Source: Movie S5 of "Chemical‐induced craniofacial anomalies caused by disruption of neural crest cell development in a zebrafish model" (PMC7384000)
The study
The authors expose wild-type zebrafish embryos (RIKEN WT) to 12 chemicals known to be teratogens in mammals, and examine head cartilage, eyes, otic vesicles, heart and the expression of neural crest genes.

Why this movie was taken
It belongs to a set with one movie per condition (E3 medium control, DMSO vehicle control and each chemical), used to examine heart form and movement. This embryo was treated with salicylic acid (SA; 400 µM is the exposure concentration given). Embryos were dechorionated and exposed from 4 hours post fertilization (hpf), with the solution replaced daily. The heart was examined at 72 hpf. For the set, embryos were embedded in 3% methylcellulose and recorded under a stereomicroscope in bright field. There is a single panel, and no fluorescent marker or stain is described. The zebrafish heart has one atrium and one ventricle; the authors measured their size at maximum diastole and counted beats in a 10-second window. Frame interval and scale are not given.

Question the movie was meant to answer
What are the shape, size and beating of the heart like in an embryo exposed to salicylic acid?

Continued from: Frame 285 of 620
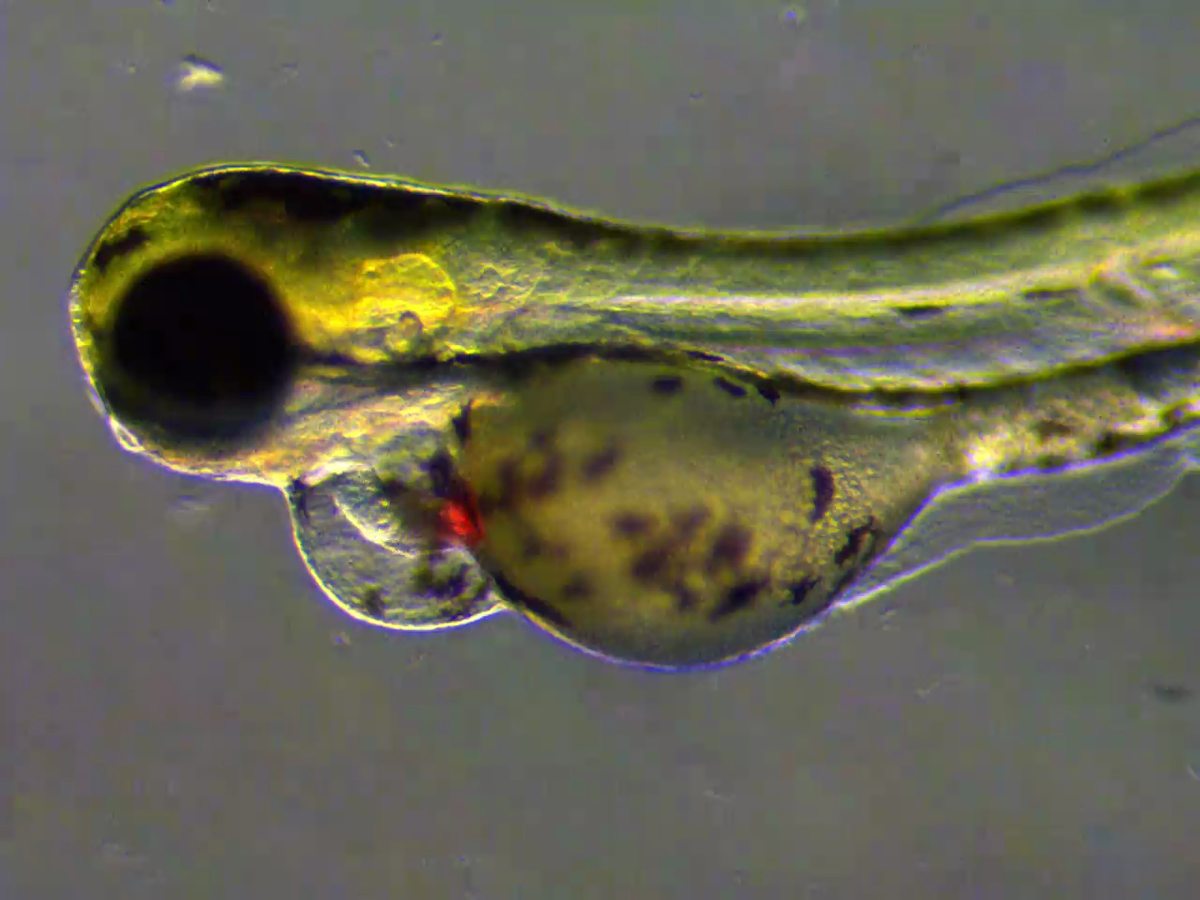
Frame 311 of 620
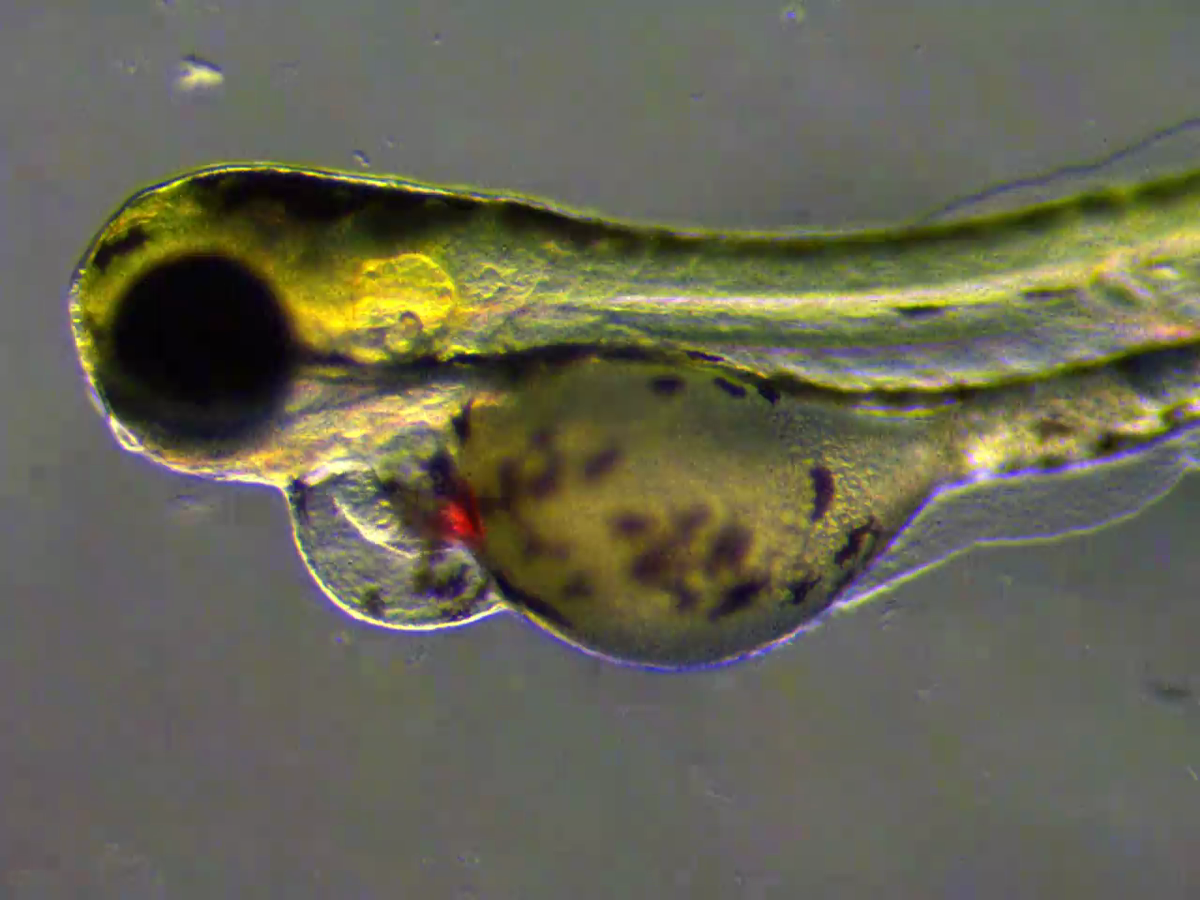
The heart completes one full beat and returns almost to its earlier shape after 26 frames, so the pacemaker's rhythm remains steady. The ventricle rounds from a slender arc into a textured bulge while the atrium is full. Near frame 300 the pool begins to narrow at the inflow with the ventricle still rounded, and by frame 303 the whole atrium is contracting and its canal end is drawn in. In the current frame the atrium has refilled and the ventricular wall is moving inward again.

Atrial emptying and the ventricle's inward movement alternate once each per beat. This argues against a block in which some atrial beats fail to reach the ventricle, but it cannot exclude a slightly prolonged delay. The stepwise emptying, inflow first and canal end next, again fits a wave crossing the atrium in the normal direction.

Red cells still do not visibly fill the ventricle, and the oedema is unchanged.

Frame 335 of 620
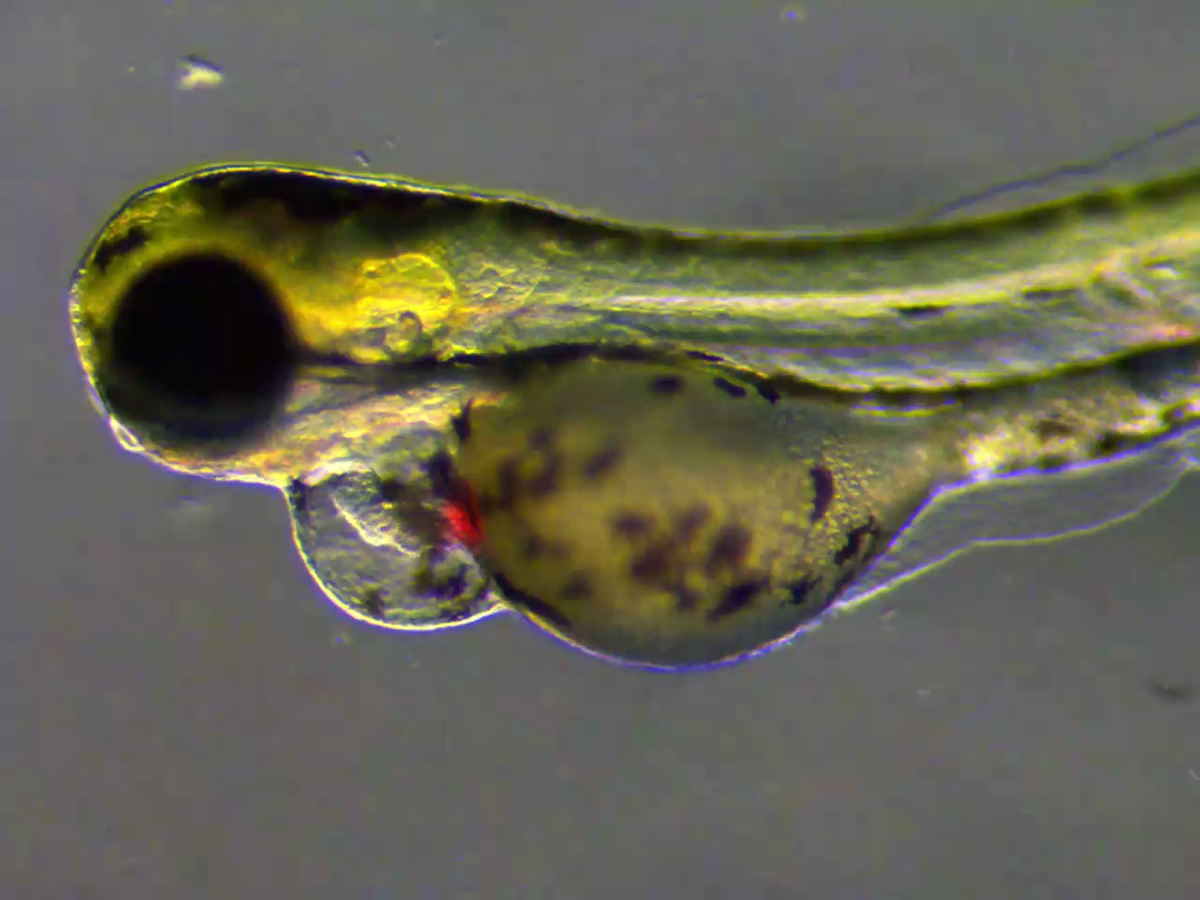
The heart completes nearly one more beat and is caught just after atrial contraction, with the atrium refilling and the fine outline of its wall fading. The ventricle's outer wall is only starting to move inward, so its contraction is probably beginning.

In this beat the recording catches the atrium partway through contraction, near frame 327: the pool has narrowed to a band and the canal end is partly drawn in, in a blurred intermediate image. The image before it showed a full pool, so no separate inflow step is visible this time. With about five captured images per beat, such a short step will sometimes fall between two of them, and its absence does not mean that the contraction spread differently.

Blood is already broad again at the inflow. That fits an atrium refilling from the yolk veins as it relaxes, but blood returning from the ventricle through the canal could contribute. Red cells remain indistinct in the ventricle, and the oedema is unchanged.

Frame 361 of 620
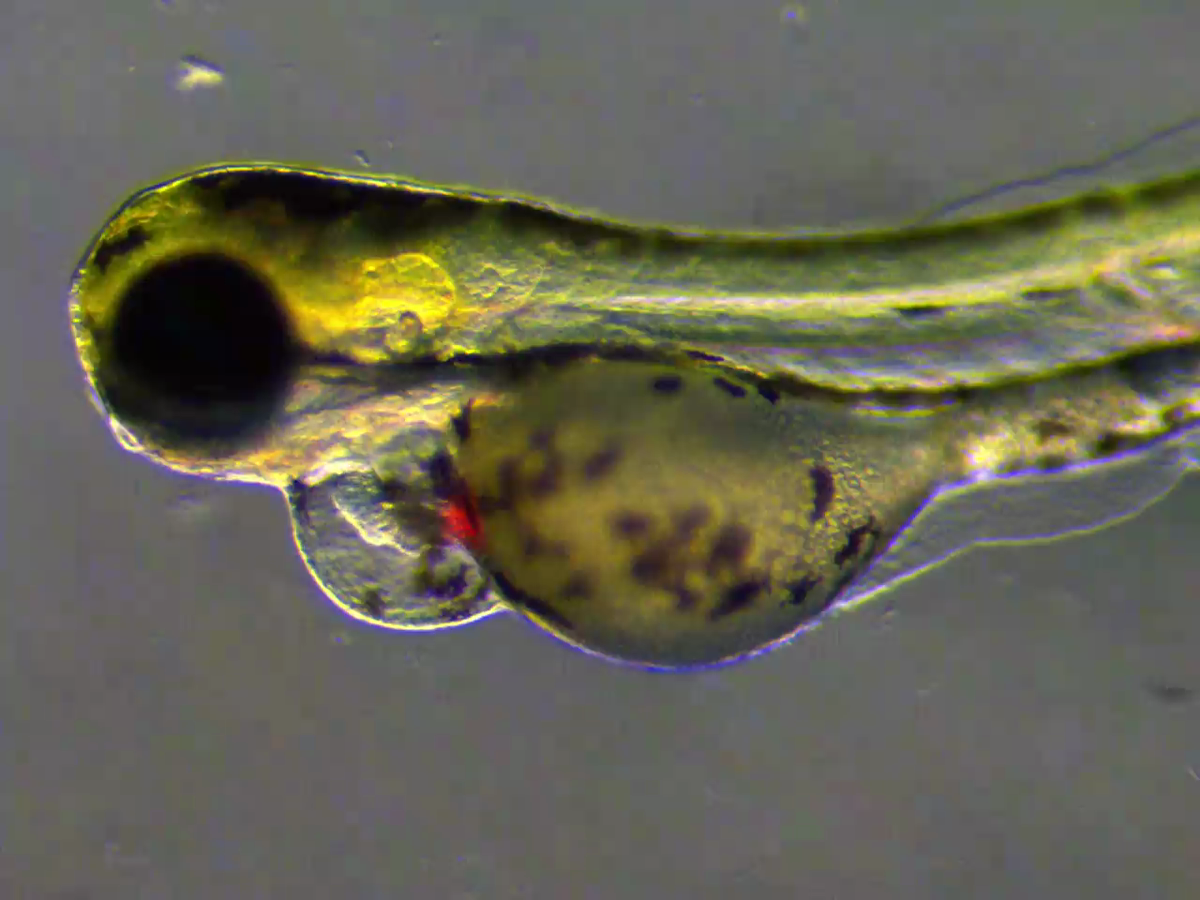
The heart completes another full beat and returns to nearly the same point, just after atrial contraction. The cycle is therefore still about 26 frames, with no dropped beat and no visible loss of rhythm.

The ventricle draws in to an arc, then rounds into a textured bulge as it relaxes. Unlike the last beat, this one shows the atrium emptying in two steps: the pool narrows slightly at the inflow near frame 351 while the ventricle is still rounded, then the whole atrium contracts by about frame 355, with its fine wall outlined and its canal end drawn in. This supports contraction spreading from the inflow.

The ventricle regains its rounded form well before the atrium contracts. As a guess, its muscle cells still clear calcium in time to relax, so a failure to relax is unlikely to be the main problem. Red cells return to the inflow as the atrium relaxes but still do not distinctly fill the ventricle, and the oedema is unchanged.

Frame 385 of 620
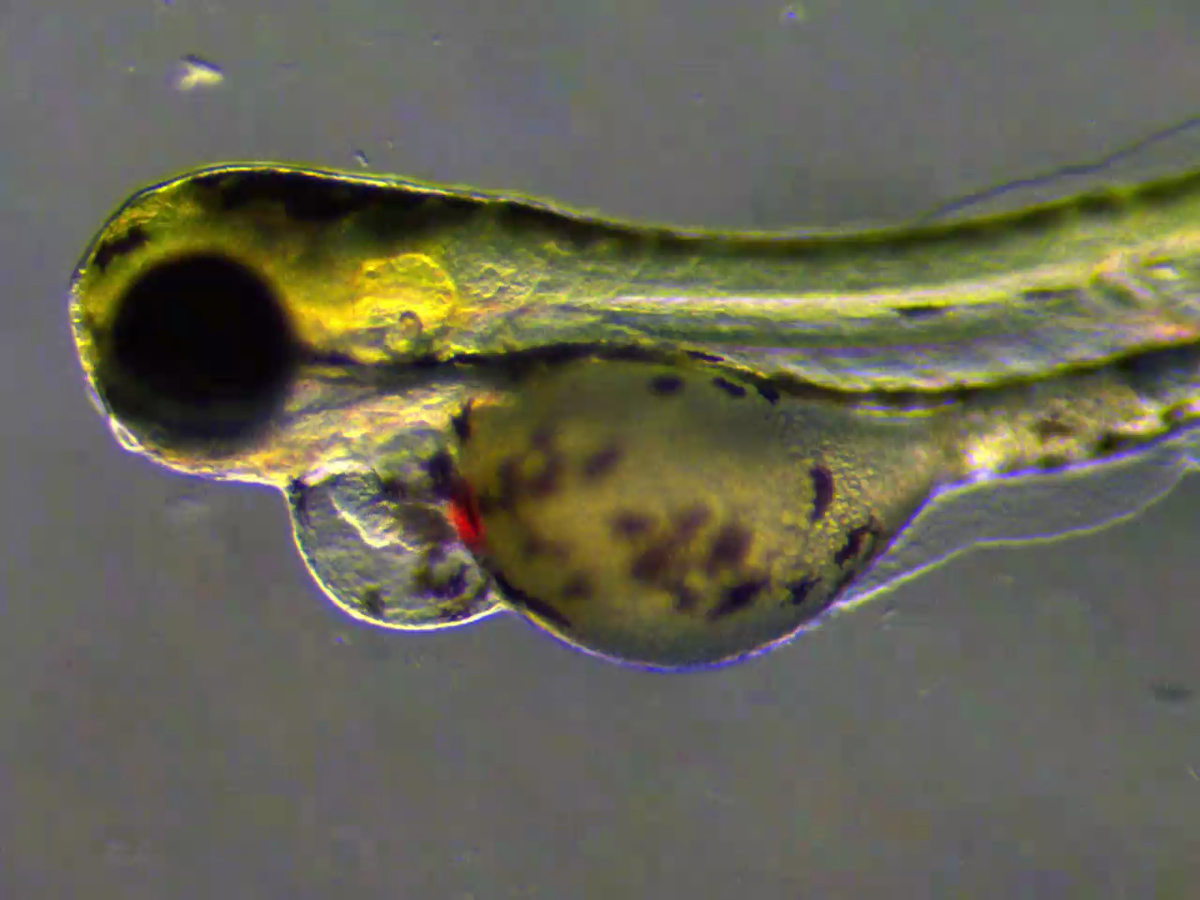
The heart completes most of another beat and is caught with the atrium contracted: red cells form a narrow band against the yolk, the small atrium is outlined by its fine wall, and its canal end is pulled inward. The ventricle's outer wall bows outward, so this is probably the moment when the ventricle is fullest.

Earlier in the interval the ventricle drew in to an arc as it contracted, then rounded again while the atrium filled. Just before the atrium contracted, near frame 379, the pool had begun to narrow slightly at the inflow while the canal end was unchanged, so the same inflow-first order is present but weak here.

With a cycle of about 26 frames, this is roughly two frames earlier in the beat than the previous frame, where the pool was broader. Comparing the two beats suggests that blood spreads back into the inflow quickly as the atrium begins to relax. Venous blood from the yolk is the likely source, but blood returning through the canal would look the same. Red cells still do not distinctly fill the ventricle, and the oedema is unchanged.

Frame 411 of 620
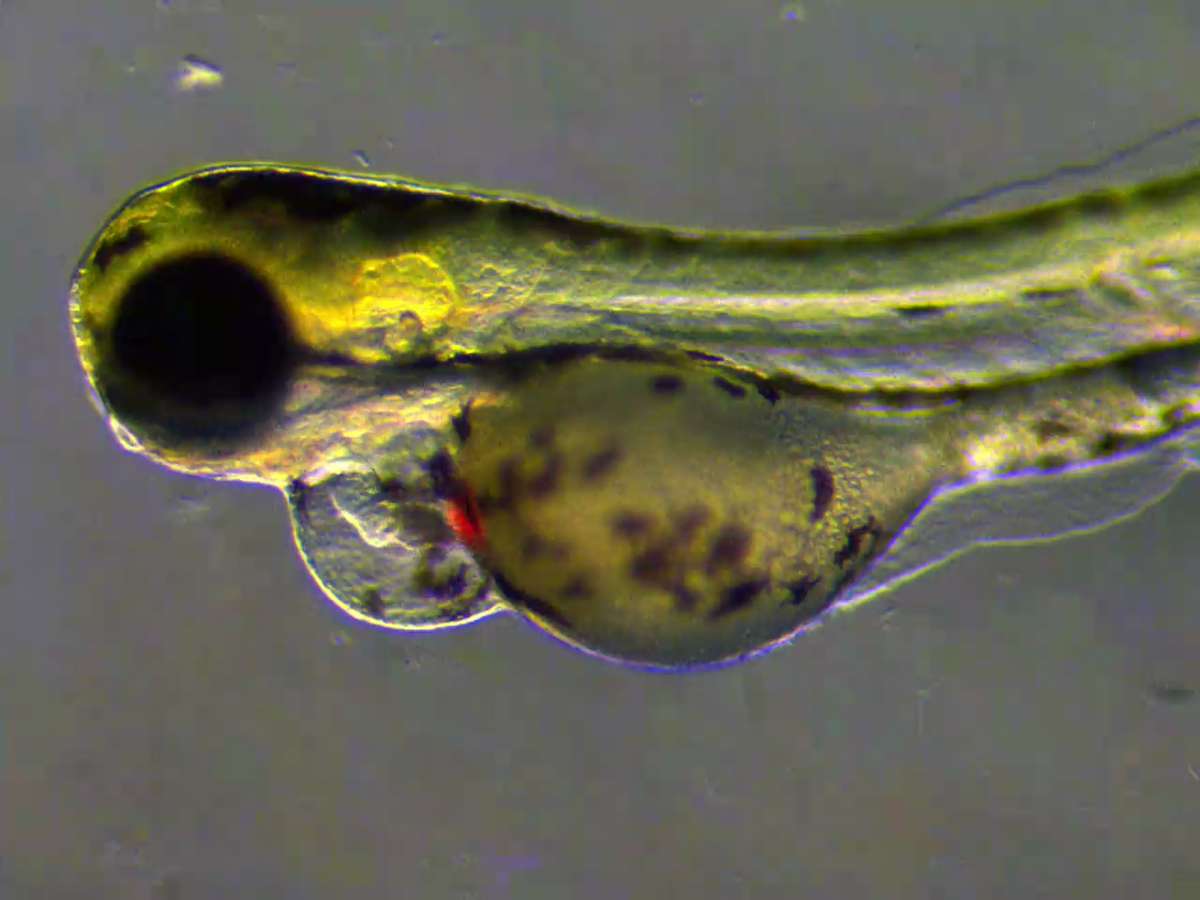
The heart completes another full beat and is again caught with the atrium contracted, its wall and drawn-in canal end looking almost exactly as they did 26 frames earlier. The pacemaker's rhythm has therefore not visibly drifted. Between the two contractions the atrium refills, the ventricle draws in to an arc and then rounds gradually to a textured bulge.

During the current contraction, red cells that had shrunk to a narrow band against the yolk begin to spread toward the heart again, although the canal end of the atrium is still pulled in. The inflow side, which contracted first, probably relaxes first and takes in venous blood while the rest of the atrium is still emptying. The wave would then leave the inflow open behind it, so some blood squeezed from the atrium could also run back into it. In zebrafish embryos, reversing flow at the atrioventricular canal is common on the second and third days, before valves mature [PMC2773122], so a leaky canal may add to this. Red cells still do not distinctly fill the ventricle, and the oedema persists.

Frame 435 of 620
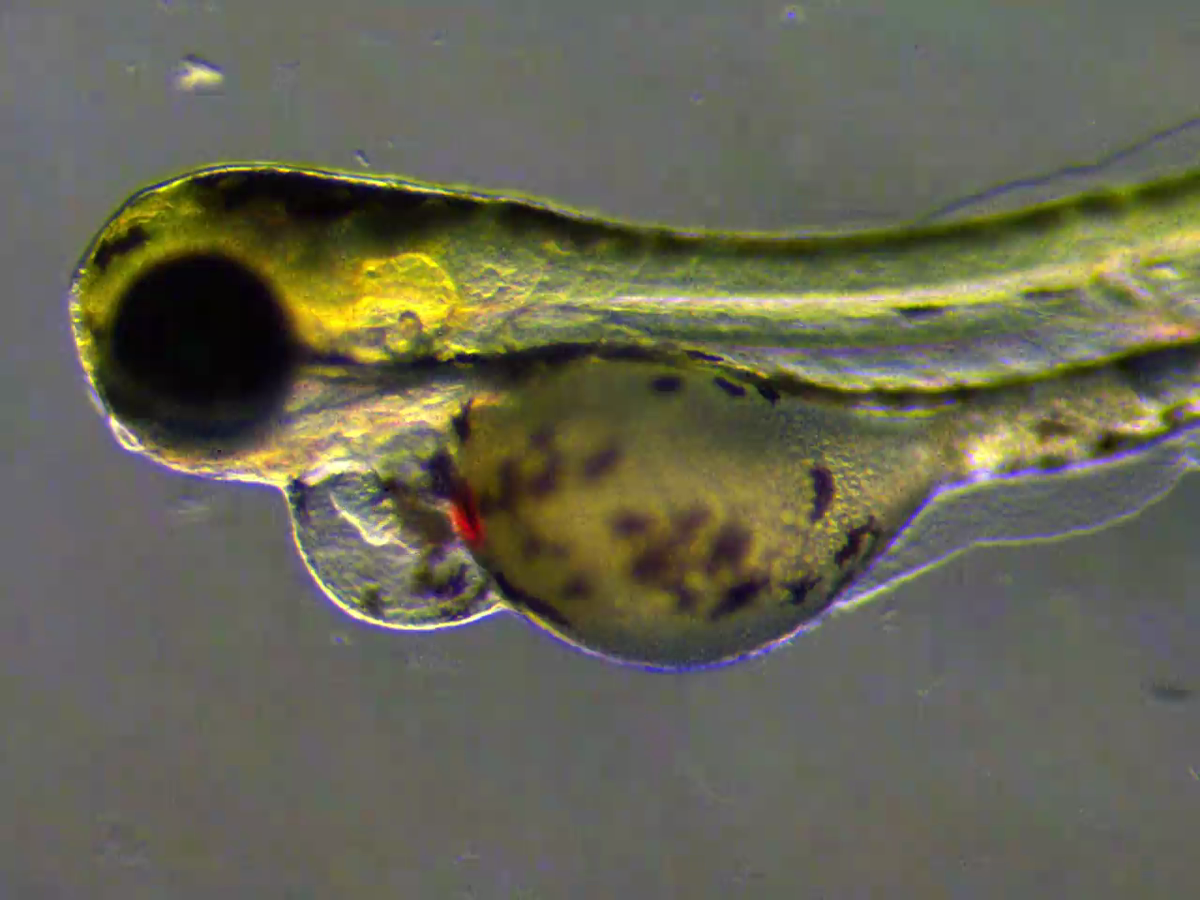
The heart completes most of another beat and is again caught as the atrium contracts. After the previous contraction the atrium relaxed and refilled, the ventricle drew in to an arc and then rounded slowly into a textured bulge. In the last few frames the pool narrowed slightly, then shrank to a band as the atrium closed.

With a cycle of about 26 frames, this is some two frames earlier in the beat than the previous frame. The canal end is drawn in similarly, yet the red-cell pool is narrower here. Comparing the two beats supports the last note: the inflow starts to refill while the canal end of the atrium is still contracted.

A dark patch remains between the ventricle and the pool even with the atrium small, although its haemoglobin tint is weaker than when the chamber is full. It may be blood left in an atrium that empties incompletely, but pigmented tissue behind the heart could look the same. Forward flow remains unproven, and the oedema is unchanged.

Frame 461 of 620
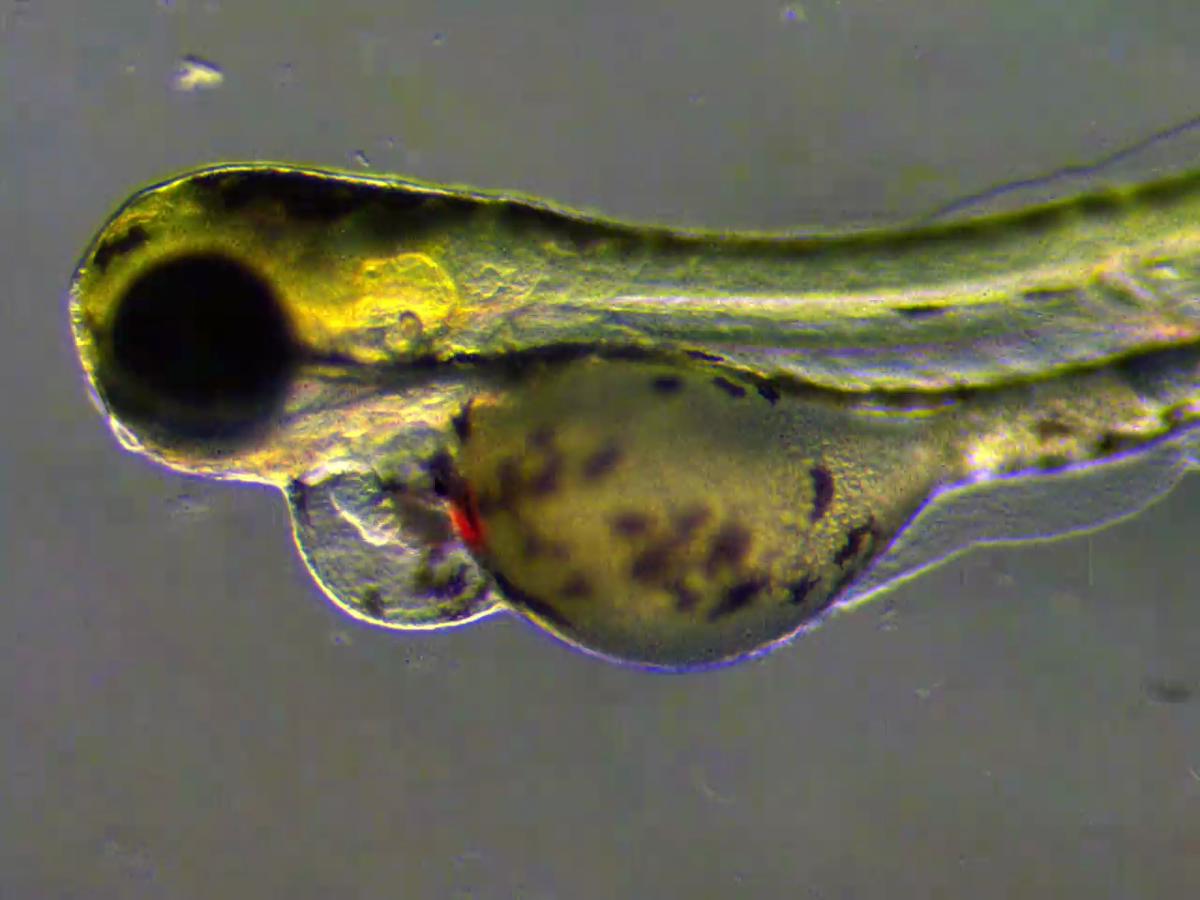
The heart completes one full beat and returns to a contracting atrium after 26 frames, so the rhythm is still steady. The previous contraction held for about four frames. The atrium then refilled, the ventricle's outer wall drew in to an arc, and the ventricle rounded slowly into a textured bulge before the atrium began to close again within the last few frames.

The dark patch between ventricle and blood pool reappears at this same phase, so it is a regular part of the beat rather than a stray clump of cells. Shortly after the previous frame, a fine curved outline bordered it. If that outline is atrial wall, the patch lies within the small, contracted atrium, which probably still holds some blood. Incomplete emptying could leave it there, as could backflow into the atrium, though pigmented tissue behind the heart remains possible.

Red cells still do not distinctly fill the ventricle, and the oedema is unchanged.

